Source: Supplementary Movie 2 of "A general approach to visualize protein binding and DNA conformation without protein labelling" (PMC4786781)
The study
The authors develop a cell-free, single-molecule assay for DNA-binding proteins. 20-kb double-stranded DNAs carrying sparse Cy3 dyes (about one per kilobase) are tethered by one end to a coverslip in a flow cell, stretched by buffer flow and imaged by TIRF microscopy. Cy3 can brighten when protein sits within a few nanometres, so brightness is used as a readout of binding, and streak length as a readout of DNA extension.

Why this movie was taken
To test the assay with Spo0J R82A, a point mutant of the Bacillus subtilis ParB protein Spo0J. Unlabelled protein (100 nM) is flowed in continuously. Only the Cy3-DNA is visible (greyscale). Boxes (yellow in the caption, some look white) mark the DNAs analysed; bright spots are sheared, shorter DNAs. One panel, a quarter of the camera field. Printed clock from -8.1 to 20.4 s, about 0.3 s per frame; zero is the authors' start of protein association. Playback 2× speed. Scale bar 5 µm.

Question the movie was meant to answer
Do the brightness and the length of individual DNAs change when Spo0J R82A is supplied, and if so, when and how?

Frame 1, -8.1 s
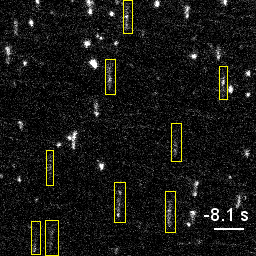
The system is a cell-free stand-in for part of the bacterial chromosome-segregation machinery. Spo0J, the ParB of *B. subtilis*, binds *parS* sites as a dimer and spreads onto neighbouring DNA. In earlier work wild-type protein also condensed DNA without needing *parS*, probably by bridging distant segments (PMC5002424, PMC4333373). R82 belongs to a conserved N-terminal arginine patch needed for spreading and since shown to bind CTP; R82A was reported to be disrupted in DNA compaction yet still to form weak foci in cells (PMC12207404). The mutant therefore tests whether DNA binding and compaction can come apart: Cy3 brightening would report protein close to the dyes, while shortening would report segments being drawn together against the flow.

At -8.1 s, before the authors' start of association, the DNAs should be bare. The nine boxed molecules fit this: they are dim, grainy streaks, about 4 to 5 µm long. A 20-kb duplex has a contour length near 6.8 µm, so flow holds them at roughly two-thirds extension, with about twenty dyes spread thinly along each. The unboxed compact spots are sheared, shorter DNAs, whose dyes sit in a smaller area, so their brightness here is not evidence of binding. Uneven brightness along the streaks probably reflects sparse dyes and thermal motion in the TIRF field. This is the baseline for both readouts.

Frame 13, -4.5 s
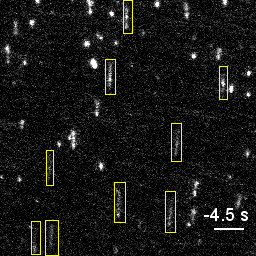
The DNAs remain in their bare, flow-stretched state: over these 3.6 s eight of the nine boxed molecules neither brighten nor shorten in a sustained way, as expected while association has not yet begun. The exception is the molecule beside a sheared spot, where one patch near the middle stays about a third brighter than usual for nearly 2 s, from about -6 s, and is still there at -4.5 s. It is confined to one place on one molecule, so it does not look like protein loading onto DNA in general; a brief slack stretch of DNA held nearer the glass, or a passing labelled fragment, is likelier, and the movie cannot tell which. Elsewhere streaks sway slightly sideways and their grains flicker from moment to moment with no common direction, probably a tethered, flexible polymer fluctuating under drag, plus photon noise from so few dyes.

The steadiness matters for the test. Flow is holding extension roughly constant, and the Cy3 shows no obvious bleaching, so a later rise or shortening would have to be shared by many molecules to count as protein acting on DNA.

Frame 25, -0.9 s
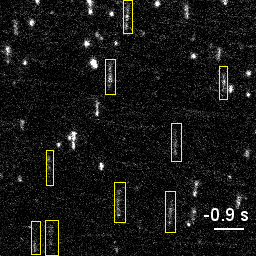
The DNAs are still in their bare, stretched state just before the authors' zero. None of the nine boxed molecules brightens or shortens in a lasting way over these 3.6 s, and the unboxed shorter DNAs hold their lengths too. The bright patch on the boxed molecule beside a sheared spot fades within about half a second after -4.5 s and does not return. It had outlasted the ordinary flicker on the other strands, so photon noise alone is a poor explanation; a slack stretch pulled straight again or a fragment drifting off would fit, and a single protein cluster leaving cannot be excluded.

The baseline now spans about 7 s, with flow drag and Cy3 emission roughly steady. It does not prove that no Spo0J R82A is present. With about one dye per kilobase, neighbouring dyes sit roughly 0.3 µm apart along the duplex, and Cy3 senses protein only within about 3 nm (PMC5180085), so the first few dimers would mostly land out of range. A visible rise should therefore need fairly dense coverage of the DNA.

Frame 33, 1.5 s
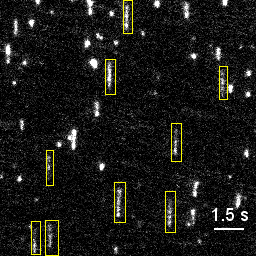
Spo0J R82A now appears to be loading onto the DNA. Through 0.3 s the boxed molecules stay within their earlier flicker; from about 0.6 s several begin to brighten, and by 1.5 s most are clearly brighter than at -0.9 s. The slender molecule left of centre and the one beside a sheared spot rise least convincingly. Unboxed shorter DNAs brighten too, while the empty background does not rise comparably, so Cy3 enhancement by nearby protein explains this better than a stray-light change, though a shift in TIRF depth is not excluded.

The rise is spread along each streak, with no front advancing from one end, which suggests dimers landing at many sites rather than spreading from a single nucleation point. Onset within about a second is plausible for 100 nM protein binding fast and largely without sequence preference.

The streaks keep their full length: binding has begun with no detectable compaction so far.

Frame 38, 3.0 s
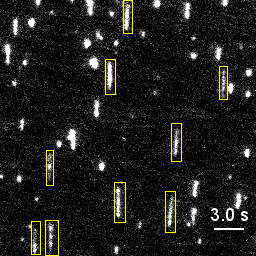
Spo0J R82A continues to accumulate on the DNA. All nine boxed molecules brighten further between 1.5 and 3.0 s, and the unboxed shorter DNAs rise with them. The slender molecule left of centre and the one beside a sheared spot, which lagged at 1.5 s, now catch up: each gains about as much signal as the bright strands do. Their late start probably means only that protein reached their dyes slightly later or that few dyes make an uneven count, since they are not refusing the protein. The slender one remains among the dimmest, as it was when bare, perhaps because it carries fewer active dyes.

The rise is slowing on the two uppermost and the lower-central molecules, while the others are still climbing, as expected if dimers are filling the last free sites at somewhat different times. Grainy streaks are becoming more continuous lines: as more dyes gain a protein neighbour, signals about 0.3 µm apart, near the optical resolution, would blend. There is still no sign of a spreading front.

The DNAs keep their full extension, and no bright cluster forms at either end. Bound protein is therefore not yet drawing segments together against the flow. This could reflect weak bridging by R82A, or simply too little time: in the study's companion movie, wild-type Spo0J has also brightened the DNA without shortening it by this time.

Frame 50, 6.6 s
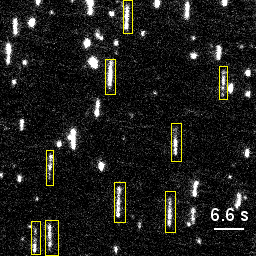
Spo0J R82A binding finishes its rise and appears to reach a plateau. Six of the nine boxed molecules still gain signal after 3.0 s, and by about 4 s all nine have levelled off, at about three times their bare signal on average; up to 6.6 s they then only flicker. The brightest streaks are partly clipped by the display, but the dimmer ones level off too. Probably landing now balances dissociation, or most dyes already have a protein neighbour. Cy3 cannot tell these apart, because exchange of one dimer for another would leave the signal unchanged, and further loading away from dyes would be unseen.

The DNAs still span their full length and sway only slightly, with no bright cluster at either end. The wild-type protein behaves differently: in the companion movie, also at 100 nM, it brightens the DNA to a similar degree, begins to shorten it at about 4 to 5 s, and has reduced it to roughly four-fifths by 6 to 7 s. Low coverage is therefore a weaker explanation for the missing compaction than it was at 3.0 s. R82A probably occupies DNA without forming bridges strong enough to beat flow drag, although slower bridging remains possible.

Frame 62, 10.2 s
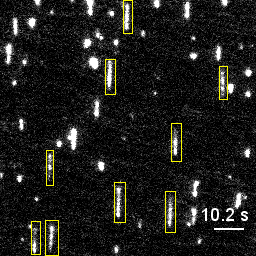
Spo0J R82A holds its plateau on the DNA: from 6.6 to 10.2 s the boxed molecules show no shared, lasting rise or fall in Cy3 signal. The slender molecule left of centre is grainier at the end, but its grains come and go from frame to frame, so this is not evidence of protein leaving. A steady signal under continuous supply fits dimers occupying the DNA at a roughly constant level. Slow Cy3 bleaching offset by slow further binding could look the same, though nothing here calls for it.

Extension is also unchanged: the DNAs still reach about as far along the flow as before, swaying only slightly, and none gathers into a compact spot. In the companion movie wild-type Spo0J has pulled its DNAs to about half their length by 10 s, so the slow bridging left open at 6.6 s is now less likely, at least at the wild-type pace. This fits earlier work in which mutating conserved arginines of this patch abolished bridging of flow-stretched DNA (PMC5002424). Spreading and bridging are not the same defect, though: the neighbouring G77S mutant fails to spread in cells yet still bridges. Here R82A separates DNA binding from compaction.

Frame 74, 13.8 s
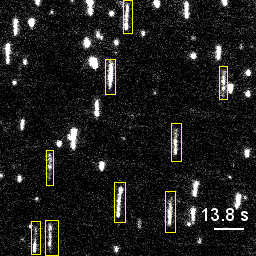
Spo0J R82A stays at its plateau on the DNA, with no compaction between 10.2 and 13.8 s. The boxed molecules show no shared, lasting change in Cy3 signal, and the dimmest strands still only flicker, so binding and loss probably remain balanced under the continuous protein supply.

The protein-coated DNAs also stay mobile. In all nine boxed molecules, most plainly the lower-central one, the same end swings sideways, by about 0.05 to 0.1 µm, while the opposite end hardly moves. The steady end is therefore probably the tether and the swinging end the free, downstream one. Extension is probably still set by flow drag on a free chain, rather than held up by the DNA sticking to the glass along its length, which would have hidden compaction.

Brightness along the strands is uneven, but in no common direction: some are dimmer toward the free end and others toward the tether. The same patterns were already faintly present on the bare DNA, so they probably reflect where each molecule carries its dyes. None of the bright stretches sharpens or moves along the strand, so they do not look like condensing clusters. Nearly 14 s of exposure strengthens the case that R82A binds without effective bridging.

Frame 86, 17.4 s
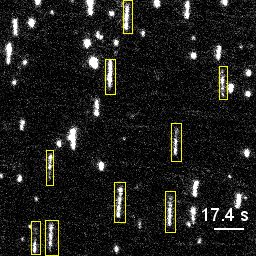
Spo0J R82A remains at its binding plateau, and the DNA stays extended, from 13.8 to 17.4 s. The boxed molecule right of centre looks thinner and grainier at the end, and one at the lower left is faint toward its free end. Its neighbour and the slender molecule left of centre are at least as bright as before, so there is no shared loss of Cy3 signal that would suggest net dissociation. Bleaching of individual dyes could add to such local dimming, but it is no larger than the flicker.

Both ends of the clearer strands keep their positions along the flow, so protein has not gathered the DNA progressively toward the tether. Small loops that shorten a strand by less than about 0.3 µm could still escape detection. The movie therefore supports binding without large-scale compaction, rather than a complete absence of bridging. Blaming the R82A substitution needs wild-type protein for comparison, and the study's companion movie supplies it: at the same 100 nM, wild-type Spo0J has by now collapsed its DNAs to compact spots at the tether. DNAs in that movie begin at a slightly shorter extension, so flow there was probably no stronger than a little below this one; a difference in drag could contribute, but hardly explains collapse against none.

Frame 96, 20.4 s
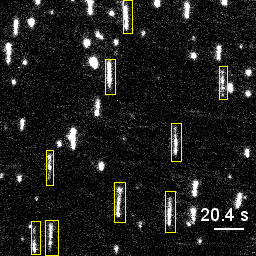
Spo0J R82A ends the movie still at its binding plateau, on DNA that flow keeps stretched. Between 17.4 and 20.4 s the boxed molecules show no shared rise, fall or shortening. The strand right of centre, thin at 17.4 s, is again a more continuous line, and the lower-left one recovers some signal toward its free end. Bleached dyes would not return, so the dimming I noted there was more likely thermal motion and photon noise than bleaching or lost protein.

Taken together, Cy3 began to brighten within about a second of the authors' zero, was halfway up at nearly 2 s, neared a plateau by 3 to 4 s, and stayed there while extension held for some 20 s. Dimers probably keep exchanging at that level, though Cy3 cannot show it. R82A therefore appears to bind DNA without large-scale compaction, on a timescale in which the wild-type protein of the companion movie collapses its DNAs completely. Slower compaction, or compaction at higher protein concentration or weaker flow, remains untested here.

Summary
Spo0J, the ParB of *B. subtilis*, binds *parS*, spreads onto neighbouring DNA and, in earlier work, compacts DNA by bridging. R82A alters the arginine patch needed for spreading and CTP binding. Here flow holds tethered 20-kb DNAs at about 4 to 5 µm, some two-thirds of contour length, so bridging must pull against drag, while sparse Cy3 reports protein within nanometres.

From -8.1 to -0.9 s the DNAs stayed dim, grainy and extended; one molecule carried a local bright patch for nearly 2 s. From 0.3 to 0.6 s Cy3 began to brighten, on most molecules clearly by 1.5 s, all along their length with no advancing front, suggesting that dimers landed at many sites. The signal was halfway up at nearly 2 s, neared a plateau by 3 to 4 s and held to 20.4 s, probably because binding balanced loss or because most dyes already had a protein neighbour. The DNAs kept swaying about their tethered ends and never gathered. R82A therefore appears to bind DNA without large-scale compaction.

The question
Brightness changes and length does not shorten. The frames from -8.1 to -0.9 s give the baseline, those from 0.6 to 3.9 s show the rise, and 6.6, 13.8 and 20.4 s show a sustained plateau on all nine boxed DNAs, about three times the bare signal on average (2.3- to 4.5-fold as displayed). The slender left molecule and the one beside a sheared spot start later but rise as well as the rest.

The movie answers the question clearly for the sign and timing of brightening and for the absence of large-scale shortening over 20 s. It answers only partly for size and mechanism: display clipping makes the fold change approximate, and shortening below about 0.3 µm on a single molecule would be missed. The study's companion movie of wild-type Spo0J at 100 nM gives the comparison: similar brightening, then shortening from about 4 to 5 s, to half length by 10 s and to compact spots at the tether by the end. That ties the missing compaction to R82A, provided flow and buffer matched. A buffer-only control is not shown.

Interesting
All nine strands look longer after binding, by about 0.3 µm. Roughly half of this can be explained by dim ends becoming visible above the display's black level; the rest, 0.1 to 0.2 µm, might be real, since a protein coat could stiffen DNA or add drag. Wild-type DNAs also lengthen slightly before they collapse. Confidence in stiffening is low. End-tracking with unclipped data, or force–extension measurements with R82A, would test it.

The molecules do not load in step: the two uppermost are half-way up at about 1.5 s, the slender left one only at about 2.4 s. With so few dyes per strand, chance may decide this; local differences in protein arrival or cooperative loading are possible. I am fairly sure of the lag, but not its cause. Many more molecules, timed against dye number and position in the flow cell, would separate them.

Compact spots also differ: some barely visible ones brighten three- to four-fold, while several bright ones change less than two-fold. Clipping may explain this, or some may be surface-stuck DNA or dye that protein cannot reach. Confidence is low. Unclipped intensities would expose clipping, and stopping or reversing flow would show which spots are mobile DNA.

